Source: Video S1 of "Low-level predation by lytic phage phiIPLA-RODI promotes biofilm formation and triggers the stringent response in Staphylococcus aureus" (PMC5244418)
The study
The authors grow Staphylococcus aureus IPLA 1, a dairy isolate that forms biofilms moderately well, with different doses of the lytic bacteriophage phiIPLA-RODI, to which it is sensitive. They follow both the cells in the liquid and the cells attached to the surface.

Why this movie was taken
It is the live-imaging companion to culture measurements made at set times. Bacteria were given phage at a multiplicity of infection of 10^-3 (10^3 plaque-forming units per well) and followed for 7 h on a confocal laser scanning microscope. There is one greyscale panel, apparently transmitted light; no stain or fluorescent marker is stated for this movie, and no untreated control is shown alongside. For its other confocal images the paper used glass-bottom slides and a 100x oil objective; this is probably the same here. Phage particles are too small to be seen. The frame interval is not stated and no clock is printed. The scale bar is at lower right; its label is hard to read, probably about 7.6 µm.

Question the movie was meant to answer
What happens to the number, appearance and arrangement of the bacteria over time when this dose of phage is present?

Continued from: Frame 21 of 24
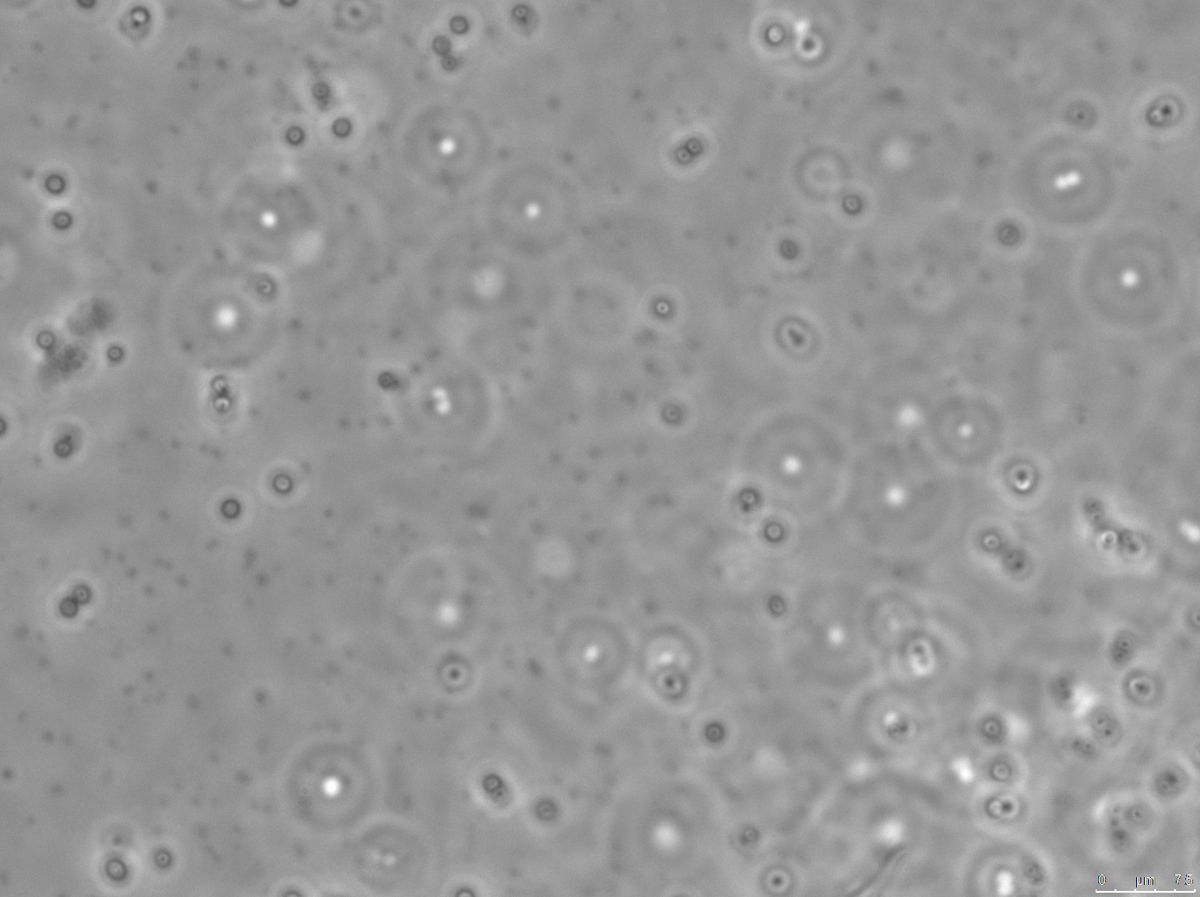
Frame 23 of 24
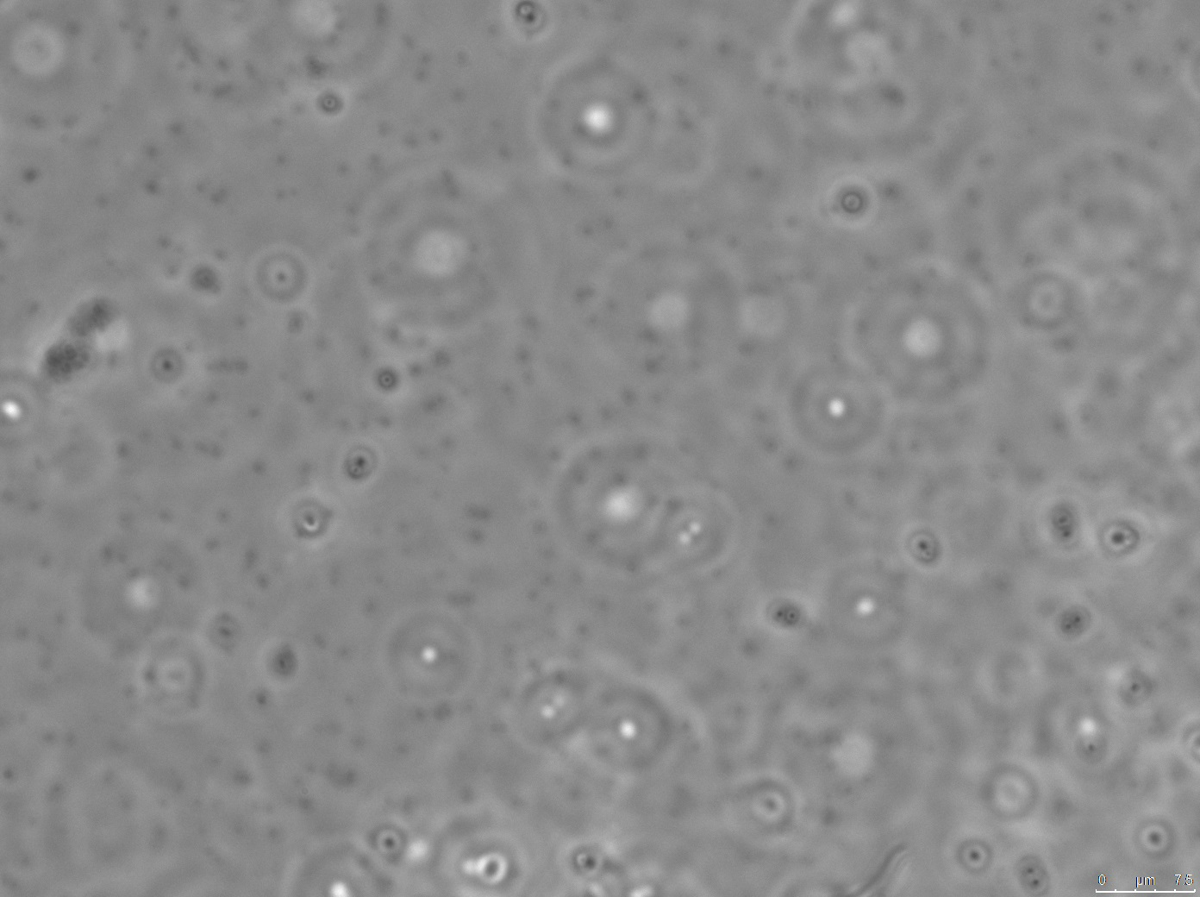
Staphylococci near the glass are still being lost, probably mainly to phage lysis. The in-focus population falls by roughly half again, to about 25, with losses spread over the interval. On the left, two pairs each lose one coccus and then the other, and the short chain near the top also goes. In one of these pairs a bright, out-of-focus body hangs just where the missing sister had been, so that cell may have lifted off rather than burst. The emptied sites are clean, with no cell-sized remnant. These were among the last sharply outlined cells, so their disappearance weakens my suggestion that they were resistant; late infection or a failing hold would both explain it.

Most remaining cocci are pale with dark internal dots. This fits damaged cells, but also cells resting slightly off focus. The pair left of centre is reduced to one small, dim body.

The specks are firmly attached: many keep their exact places, and their number stays about level while the cells halve. Most were therefore probably laid down earlier, during the main crash. The granular patch keeps its two-lobed outline; it looks denser mainly because the cells over it have cleared, so I see no sign that debris is clumping there.

Out-of-focus cells dip and then return to about their earlier number, so some still drift in the liquid, perhaps including survivors. No division or regrowth is visible.

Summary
Bacterial doubling supplies hosts while each phage burst releases more phage, so a low dose can lag for hours and then overtake the culture. Times assume 24 even frames over 7 h. A few *Staphylococcus aureus* cells settled on the glass at first. One founder pair held its place from the start and became a tetrad by about 2 h (frame 8), when groups numbered just over twenty. Cells near the glass then doubled about every 28 min until about 4 h (frames 8–14), a rate division could supply, with daughters from the liquid landing on open glass. Clumps joined into a patchy network (frame 14) and, by about 5 h (frame 17), a nearly confluent, stacked layer, although attachment stayed partly reversible.

Decline was slight at frame 18 and abrupt by about 5.5 h (frame 19). In-focus cells fell to a little over a hundred (frame 20), then 50–60, then about 25 by 6.7 h (frame 23) and no more by the last frame, leaving pale cocci, specks and out-of-focus cells. Phage lysis after several infection rounds is the likely cause.

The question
The bacteria first multiply and assemble, then crash. Their number rises from a few to a nearly confluent layer (frames 1–17), then drops across the field (frames 18–24). Their arrangement passes from separate pairs and tetrads, through clumps, to a stacked layer, and back to isolated cocci. Late cells are mostly pale with dark internal dots, among specks on the glass. The specks were nearly absent before the layer formed. The pale look is weaker evidence, because intact cells looked alike when slightly off focus early on (frames 4–5). No regrowth is seen.

The movie answers what happens clearly, but the cause only partly. Phage are invisible, no single burst is caught, detachment may contribute, and there is no untreated control. It also cannot show whether this dose changed attachment or biofilm formation before the crash.

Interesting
1. During collapse, several attached pairs lost one coccus while its sister stayed, then lost the second (frames 20–23). Joined sisters may be infected or burst at different times. In one pair a blurred body hung where the missing sister had been (frame 22), so some may lift off instead. Fairly sure of the pattern, unsure of lysis. Test: image every few seconds with a dead-cell dye, with and without phage.

2. Hundreds of specks appeared by the collapse, stayed fixed to the glass, and kept a steady number while cells still fell (frames 21–23). Wall debris and released DNA could condition the surface for later biofilm. A two-lobed granular patch on the left is different: it was stuck there by about 3 h (frame 11), was hidden under the layer, and reappeared unchanged, so it predates the crash. Sure that both persist; their composition is a guess. Test: stain extracellular DNA and wall, add DNase, then reseed with fresh bacteria.

3. Pale, dotted cocci and out-of-focus cells remained late (frames 23–24). The pale cocci may be emptied walls, stalled infections or simply intact cells off focus, and the floating cells may include resistant or tolerant survivors. Low confidence. Test: focus stacks with viability staining, electron microscopy, and plating survivors for phage re-challenge and regrowth.

